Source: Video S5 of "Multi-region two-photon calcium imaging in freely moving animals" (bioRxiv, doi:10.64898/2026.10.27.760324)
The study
The authors build a 1.1-g head-mounted two-photon microscope (MINI2P-II) and try it in freely moving mice and zebra finches.

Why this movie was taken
It is the juvenile bird test; another movie shows an adult male. A 44-day-old male zebra finch (about 14 g) carries the microscope over HVC, a premotor area for song, and shares an enclosure with a female. HVC was injected with AAV-GCaMP6s, a calcium sensor that brightens when calcium rises; a red retrograde tracer in Area X was used to identify HVC. Top left: two-photon image in grey, 7-frame running average. Top right: external camera view of the enclosure. Bottom right: spectrogram of the sound track (colour is amplitude, about 10 Hz to 10 kHz), with a moving vertical bar marking the current time. Bottom left: text labels. Printed frame rate 14.5 Hz, real-time playback; the clock runs from 0 to 31.29 s in the usable frames. No scale bar in the frames shown; the microscope's maximum field is 450 × 450 µm.

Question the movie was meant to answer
Can calcium signals from individual cells be followed in a freely moving juvenile finch, and what do they look like alongside its behaviour and the sound?

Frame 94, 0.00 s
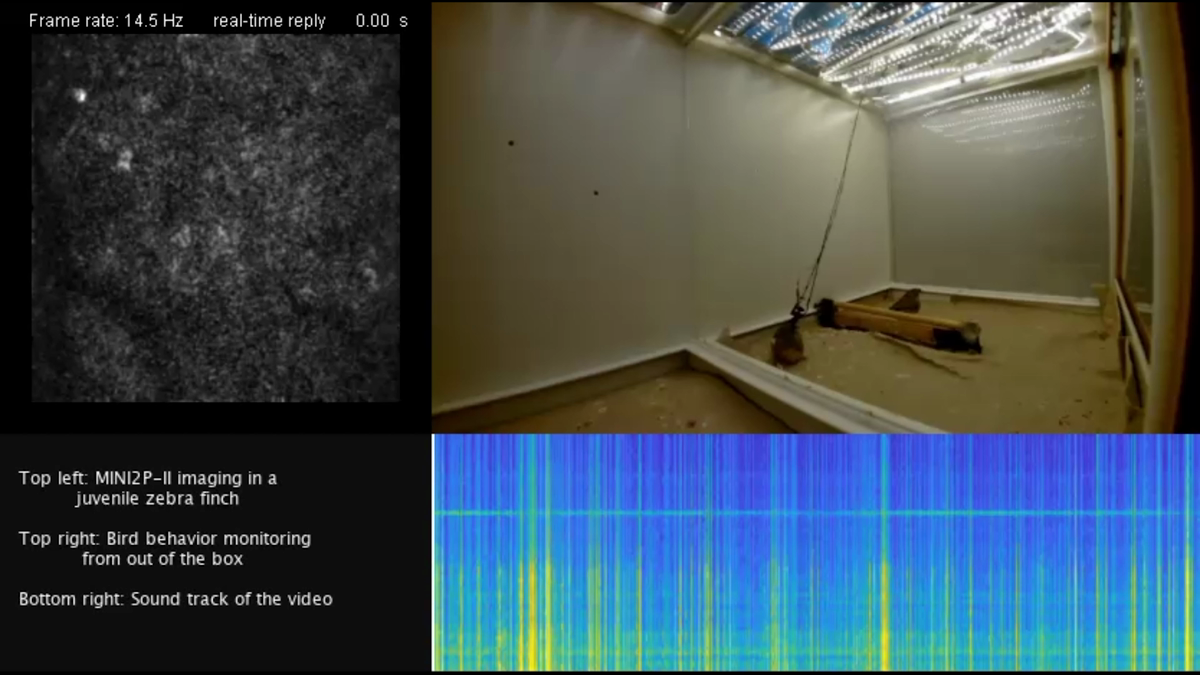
HVC of a young male finch is the system here: a premotor nucleus whose neurons help set song timing by driving RA, the motor output nucleus, and Area X, the basal ganglia nucleus needed for song learning. In adults, other work shows that RA-projecting neurons fire brief, sparse bursts locked to moments in the song, while local interneurons fire far more densely. At 44 days a male is near the end of subsong, which does not require HVC, and about to enter plastic song, which does (PMC11667989), so its HVC sequences are still forming. GCaMP6s turns spiking into slow calcium transients, further smoothed by the roughly half-second running average, so the test is whether single cells can be followed as he moves, not whether individual spikes can be timed.

At the start, most of the HVC field is dim, with a few compact bright spots, probably somata, and fainter patches of cells or neuropil. One frame cannot separate active cells from those with high sensor expression or resting calcium, nor assign projection class. The tethered male is on the floor near the perch, with what is probably the female beyond it. The sound track, already laid out in full, spans about 70 s and holds scattered broadband bursts, nothing like the dense, repeating run of loud blocks that song makes in the companion adult recording. It is too compressed in time to tell a short call from movement noise, so calls, which also engage HVC (PMC7406282), cannot be excluded.

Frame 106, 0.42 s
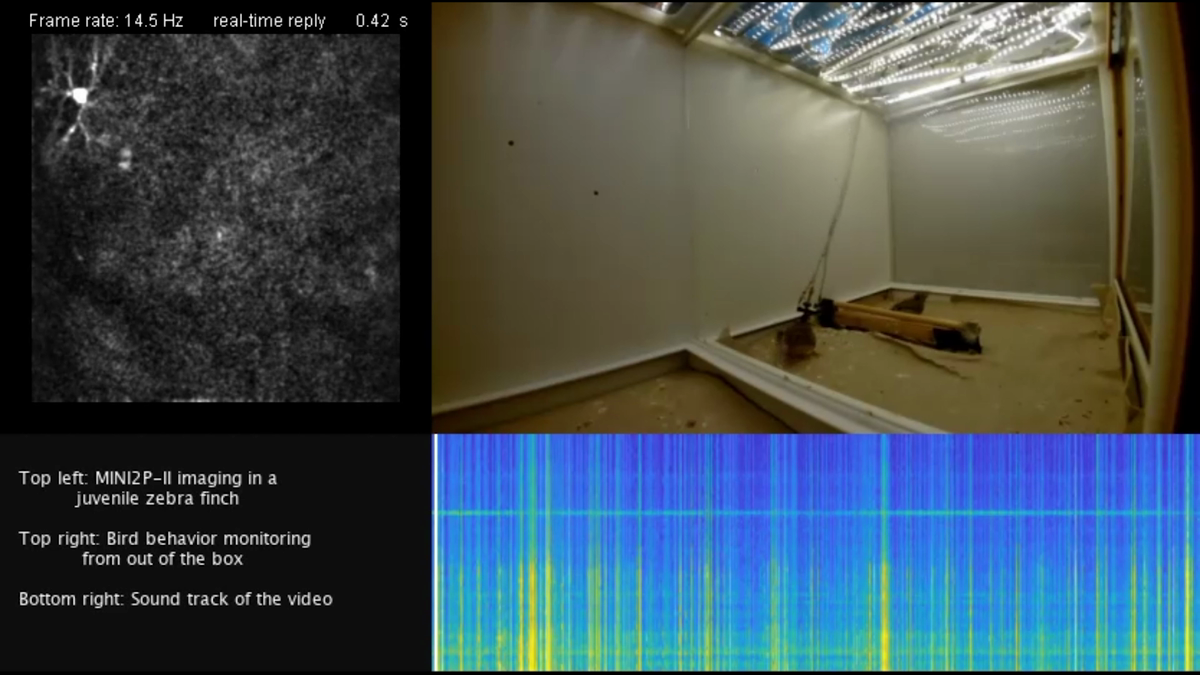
One HVC neuron undergoes a large calcium rise while most of the field stays dim, probably because it fired a burst of action potentials. Its soma, already bright at the start, brightens strongly. A faint process appears by 0.14 s, and several branching dendrites are lit by 0.28 s and still bright at 0.42 s. Spikes spreading back into the dendrites and opening voltage-gated calcium channels would explain soma and branches brightening together, with synaptic input possibly adding calcium. The running average blurs the true onset and any order between soma and dendrites.

Tissue shifting into focus is less likely, since the nearby pair of spots keeps its place and much of its brightness. This makes the starting soma signal probably resting fluorescence or an early rise. The cell could be a projection neuron or an interneuron. The male moves while the dendrites fill, his body blurring at about 0.3–0.4 s as he shifts toward the perch. A movement, arousal or sensory-feedback signal could therefore be reaching this cell, although one event cannot establish that. The sound is broadband here, with no clear syllable.

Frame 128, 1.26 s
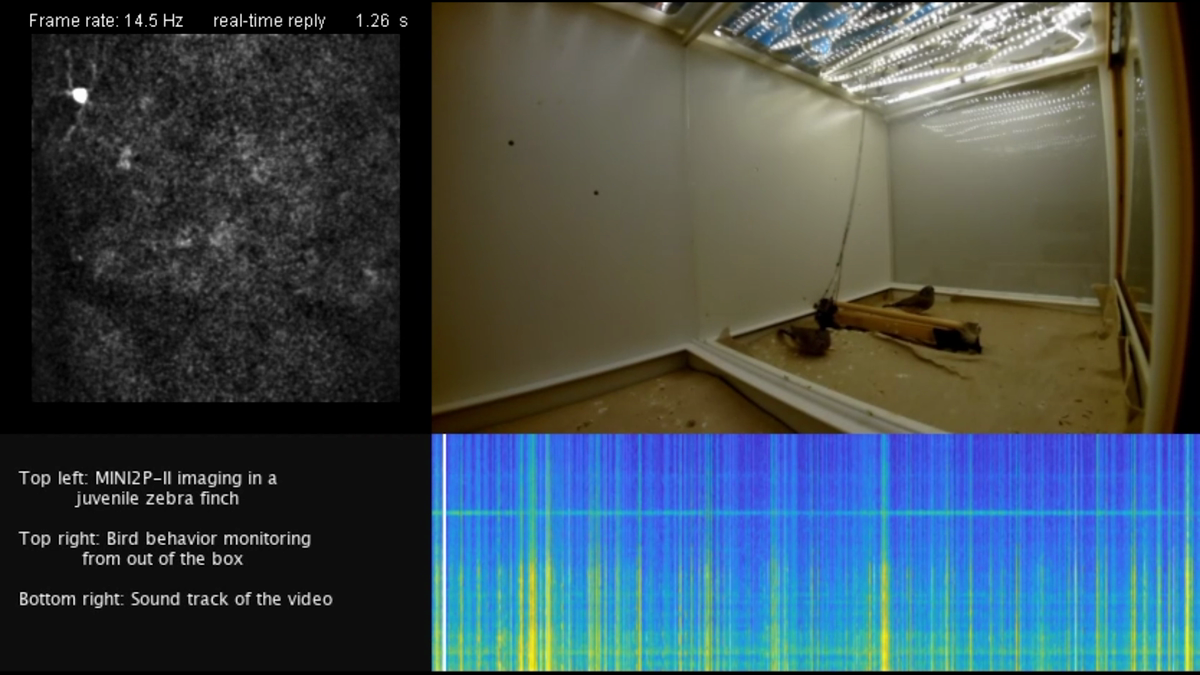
The neuron is now clearing calcium from its dendrites, while its soma stays bright. Dendritic signal peaks at about 0.5 s and falls to half by about 1.05 s, with upper, side and lower branches fading at a similar pace, leaving only faint stretches above and below the soma by 1.26 s. Thin dendrites have much membrane for little volume, so pumps and exchangers can clear their calcium faster than the soma's. A decline over several hundred milliseconds fits GCaMP6s kinetics after a burst has ended. The soma is saturated on the display, though, so it may be declining unseen or still receiving spikes.

Faint patches mid-field look clearer from about 0.84 s, but their signal does not rise in a sustained way, so they are weak evidence of other active cells. The male keeps moving until about 1.0 s, turning beside the perch, and then settles as the dendrites darken, so the whole event roughly spans his bout of movement. The steady positions of the bright soma and its neighbours show that cells remain trackable. No clear song syllable accompanies this.

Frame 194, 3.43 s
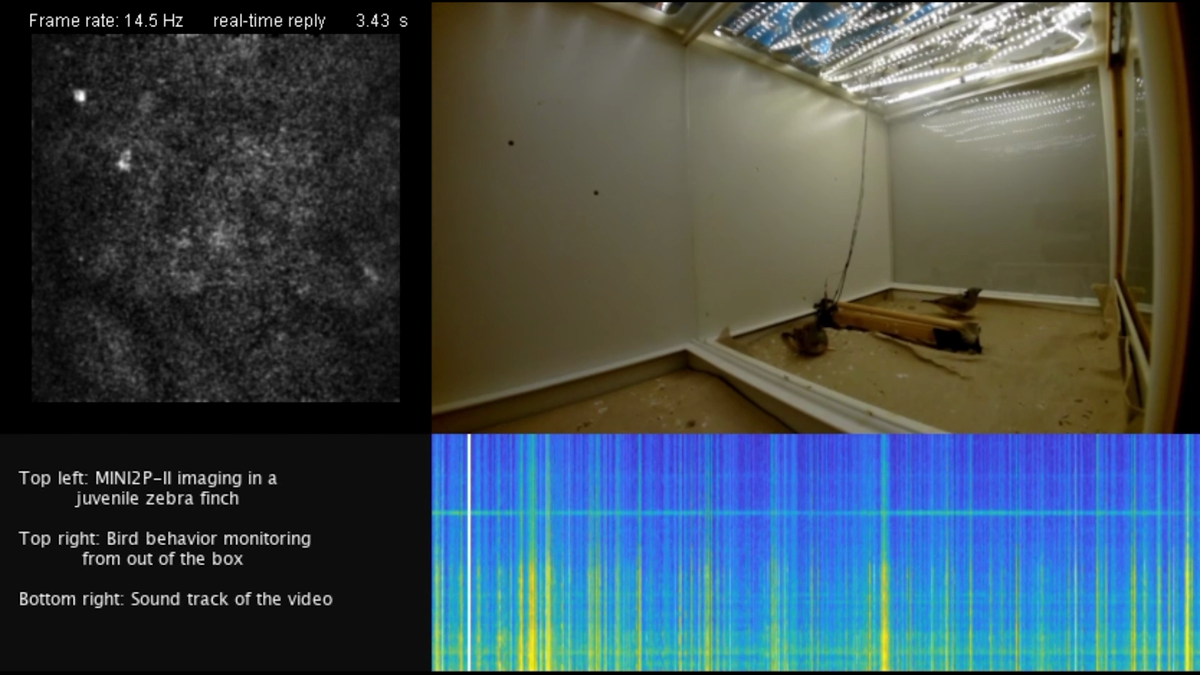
The active HVC neuron is returning toward its resting calcium level. Its remaining dendritic signal is small by 1.96 s and gone by about 2.5 s, while its soma shrinks to a smaller, dimmer spot over the next second, though it is still among the brightest in the field at 3.43 s. With no clear rebound, the simplest reading is that the main burst ended and the soma is slowly extruding and buffering calcium, with GCaMP6s's slow calcium release stretching the tail. Occasional further spikes could also prolong it. The nearby pair of spots stays in place at similar brightness, so a focus shift is an unlikely cause of the decline.

The rest of HVC shows no comparable event. Of the two mid-field patches noted earlier, only one remains reasonably distinct, so their emergence is weak evidence of activity. The male is nearly still beside the perch. The other bird, probably the female, hops along the wall at about 2.6 s, and the neuron's calcium keeps falling through it, so seeing or hearing another bird move does not by itself recruit this cell. No clear song syllable appears.

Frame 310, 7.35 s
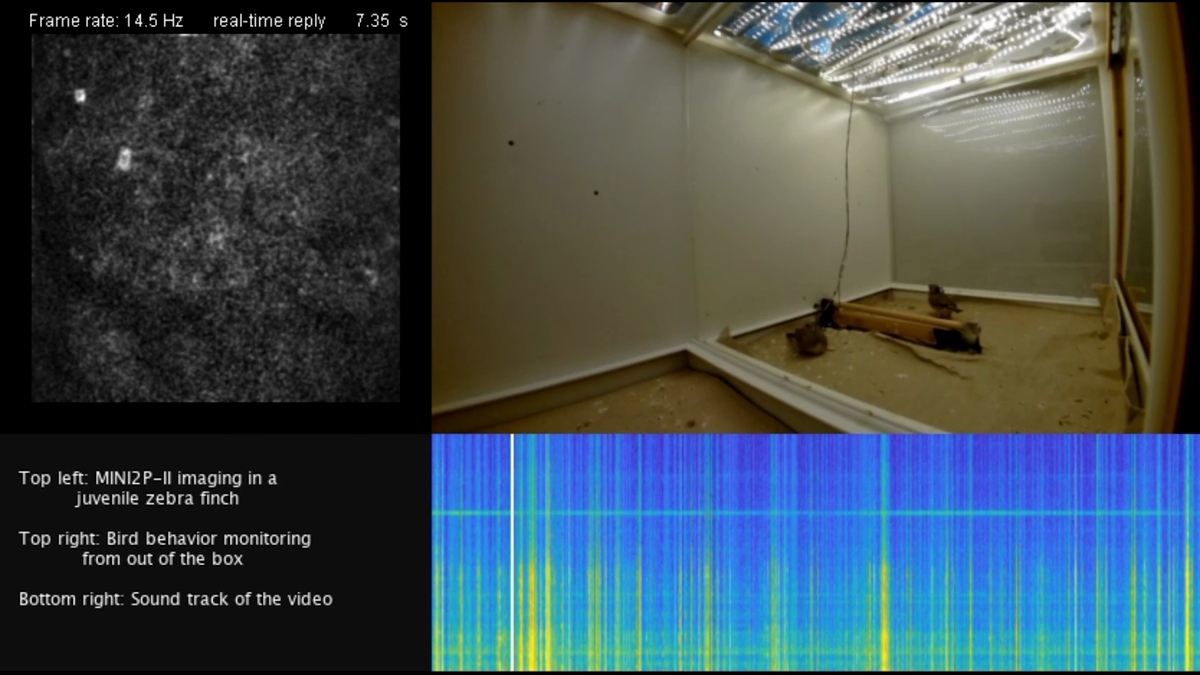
HVC shows no new large calcium event over these four seconds, and the neuron that fired at the start stays quiet. Its soma holds a compact, fairly steady signal and no dendrites light up again, so it has probably settled near its resting level, although the display cannot exclude occasional single spikes. The contrast between one large burst and a long silence could fit sparse firing, but one event cannot identify the cell type.

The nearby pair does not stay silent: it has modest rises of about half a second at roughly 4.7 s and again at 7.3 s, with a weaker one between, probably a few spikes each. By 7.35 s its two parts look almost joined, so it may be two touching somata or one soma whose sensor is kept out of the nucleus. The mid-field patches wax and wane without a sustained rise, which weakens the earlier reading of activity there.

The male stays beside the perch, making only small movements, which fits the main neuron's silence. The probable female turns at about 6.4 and 7.1 s; the second turn coincides with the pair's rise, but the first and the 4.7 s rise show no close match. No recognisable syllable occurs, so this is probably non-singing activity.

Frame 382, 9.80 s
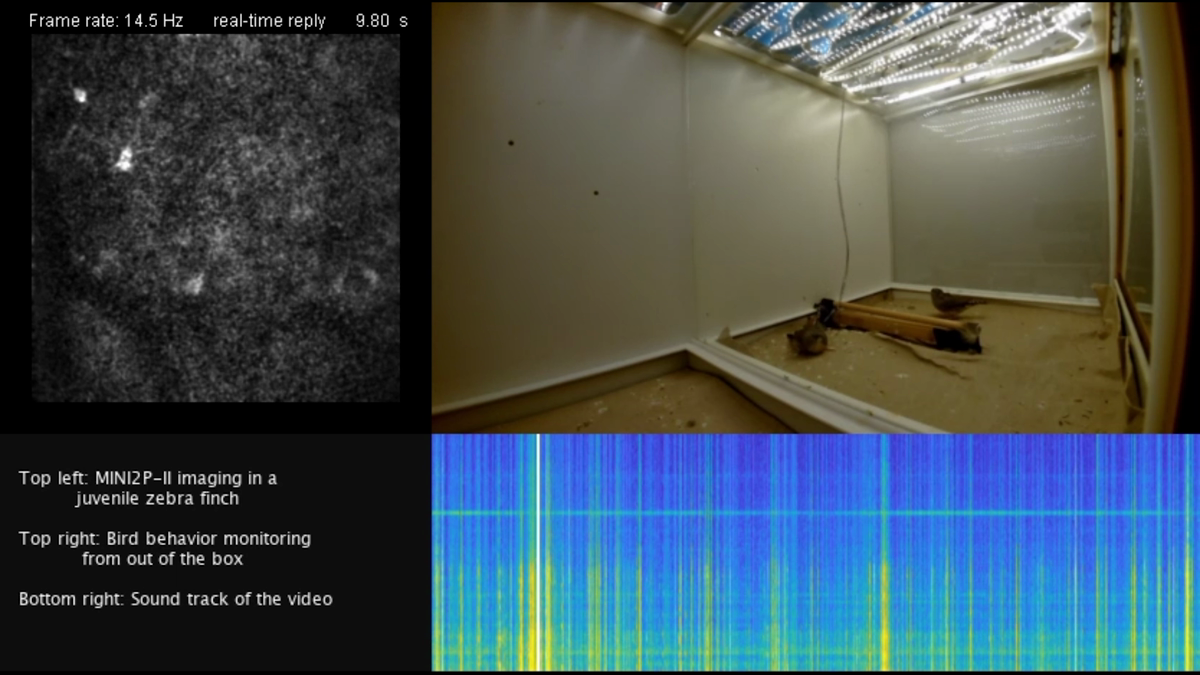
Several HVC cells show higher calcium almost together at the end of this interval, after about two quiet seconds. Between about 9.45 and 9.80 s the pair of spots brightens sharply, in both parts but most in the lower, while a previously indistinct soma appears in the lower middle of the field and a ring-like cell and its neighbour become slightly clearer. The ring fits GCaMP6s filling the cytoplasm but not the nucleus. The neuron that fired at the start changes little, so this is not a uniform brightening of the field.

Shared synaptic input, perhaps linked to hearing, arousal or preparation to move, could recruit these cells together. The loudest broadband sounds of the interval come at about 8.0 and 9.0 s, while both birds are nearly still, so they could be calls or noise from outside the camera's view. In other work HVC neurons respond to a mate's calls (PMC7406282). The other bird turns at about 9.4–9.5 s, just before the rise, while the male himself is still nearly motionless. That makes his own movement an unlikely trigger and a depth shift less likely, though the newly visible soma is less certain until its decay is seen.

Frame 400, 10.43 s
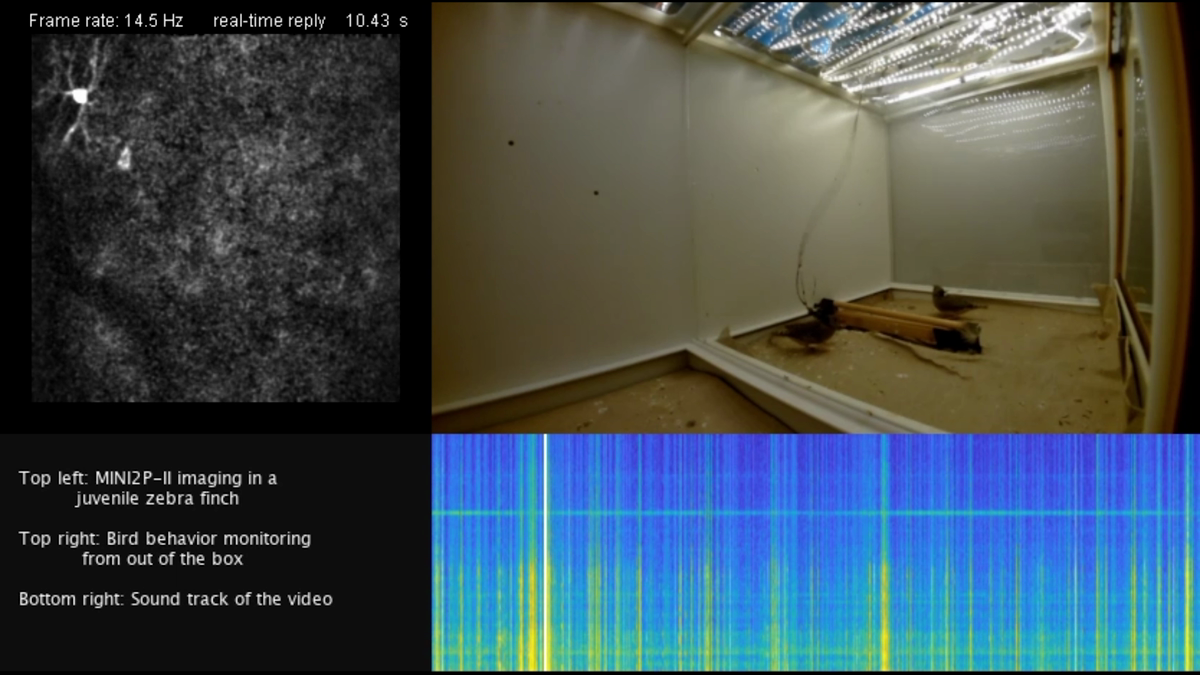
The HVC neuron that fired at the start is having a second large calcium event, probably from another burst of spikes, after about nine seconds without one. A faint branch is already visible at 9.80 s. Its soma swells in brightness by 10.08 s, and much of the same dendritic tree is lit by 10.15 s and still bright at 10.43 s. The repeated branching pattern identifies it as the same cell.

The nearby pair, which brightened first, shows a thin neurite until about 10.15 s, then dims as this neuron rises. This staggered order suggests related but not synchronous recruitment, though it does not show that one drives the other.

The lower-middle soma peaks at about 9.87 s and is nearly lost by 10.43 s. That is quick for GCaMP6s in a soma, so its burst was brief and a slight depth shift may have added to it. The male lifts his head from about 9.95 s and swings round to the perch by 10.4 s as the tree fills. As in the first event, this neuron's calcium rises with his own movement, so a movement or arousal signal is a good candidate; no clear syllable accompanies it.

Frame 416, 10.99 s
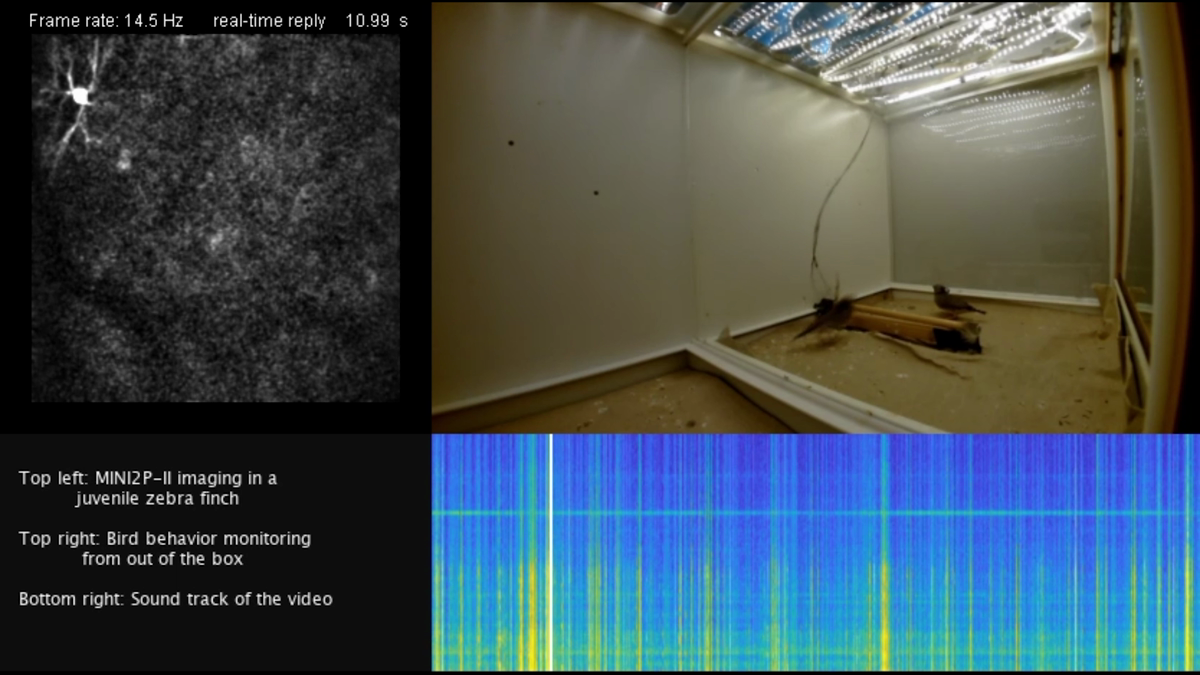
The neuron that fired twice has a second wave of calcium within its second event, so it probably fired again rather than simply holding its level. Its dendritic signal dips slightly by about 10.55 s, then climbs about half as high again to its strongest level so far at 10.99 s, with the branches beside and below the soma brighter and more continuous. The soma stays at or near display saturation. The first event had no such second climb, so this burst was longer or came in two parts.

The nearby pair keeps dimming and is a weak double spot by 10.99 s, over a second after it brightened, which fits calcium clearance after a shorter burst. The opposite trends of two neighbours argue against a general change of focus. One mid-field patch becomes more compact, but its activity is uncertain.

The male pauses upright against the perch at about 10.7–10.9 s and launches into a hop at about 10.95 s. The climb begins during that pause and peaks with the launch, so calcium rises with the hop or slightly ahead of it, as a preparatory, premotor or arousal signal would. The half-second averaging leaves the exact order open. No clear syllable occurs.

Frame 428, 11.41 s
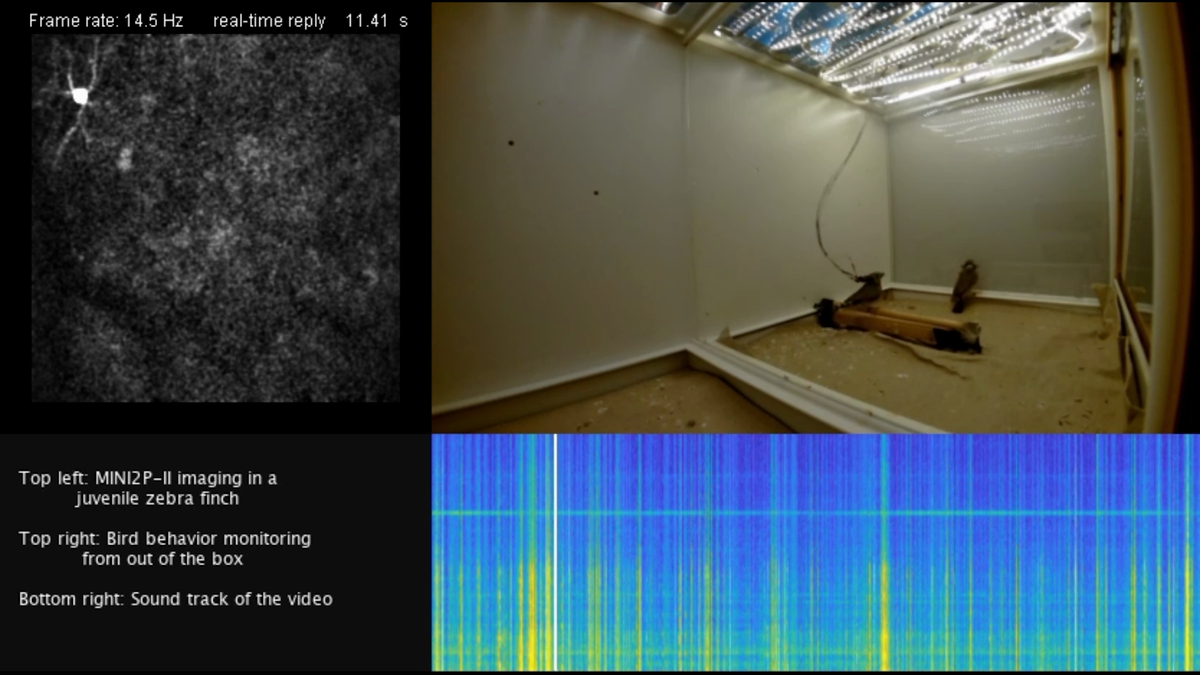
The neuron that fired twice passes its peak as the male hops onto the perch, and its dendrites then begin clearing calcium, so spiking has probably slowed or stopped. Dendritic signal is highest at about 11.03 s, with the bird in mid-air, and falls by half within about half a second, while the soma stays near display saturation. This repeats the first event, in keeping with faster clearance from thin dendrites.

The male lands by about 11.10 s, and the other bird springs up and turns at about 11.3 s. The neuron's calcium falls after the landing and is not renewed by the other bird's leap. In both events so far, this cell's calcium has risen and fallen with the male's own movement, which makes a link to his movement or to the arousal around it more likely than a response to his companion. Two events are too few to be sure.

The soma and nearby pair keep their places through the hop, so these cells remain trackable during vigorous movement. The pair stays dim and the compact mid-field patch turns diffuse again, so neither shares the main neuron's peak.

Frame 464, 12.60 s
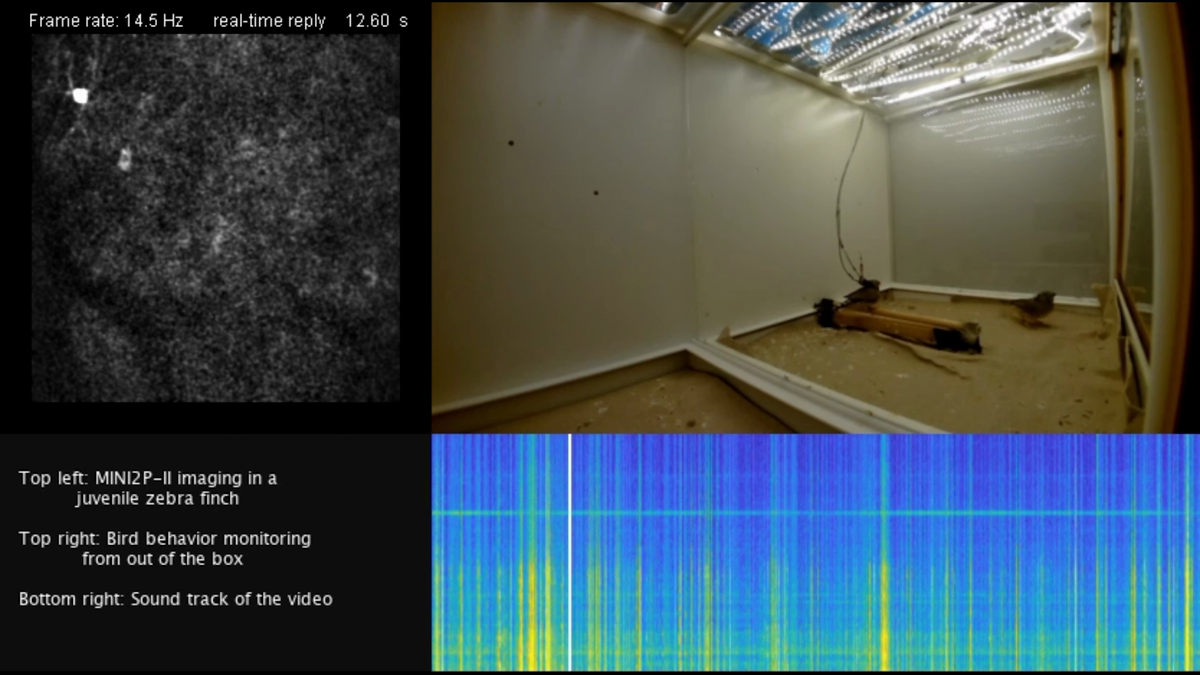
The neuron that fired twice is clearing dendritic calcium, with one small rebound on the way. Its branches dim to about 11.9 s, brighten slightly to about 12.4 s and are faint stretches again by 12.60 s, probably from a few added spikes. Its soma stays near display saturation, so its own decline may be hidden.

The nearby pair has a second rise: it brightens from about 11.7 s, peaks near 12.12 s and is dim by 12.60 s. The main neuron's small rebound follows it by about a quarter of a second, so the pair again leads, as it did in the second event. By 12.60 s its outline looks partly hollow, slightly favouring one soma with an unlabelled nucleus over two cells. A ring-like soma near the far edge of the field also becomes clearer from 11.83 s and persists.

The male is fairly still on the perch while the other bird drops from the wall at about 11.9 s and bounds away at 12.5 s. The pair's rise comes with the first of these, so visual or social input could be involved, but one coincidence is weak evidence. A small depth shift remains possible, especially since the pair dims quickly for GCaMP6s. No clear syllable accompanies these changes.

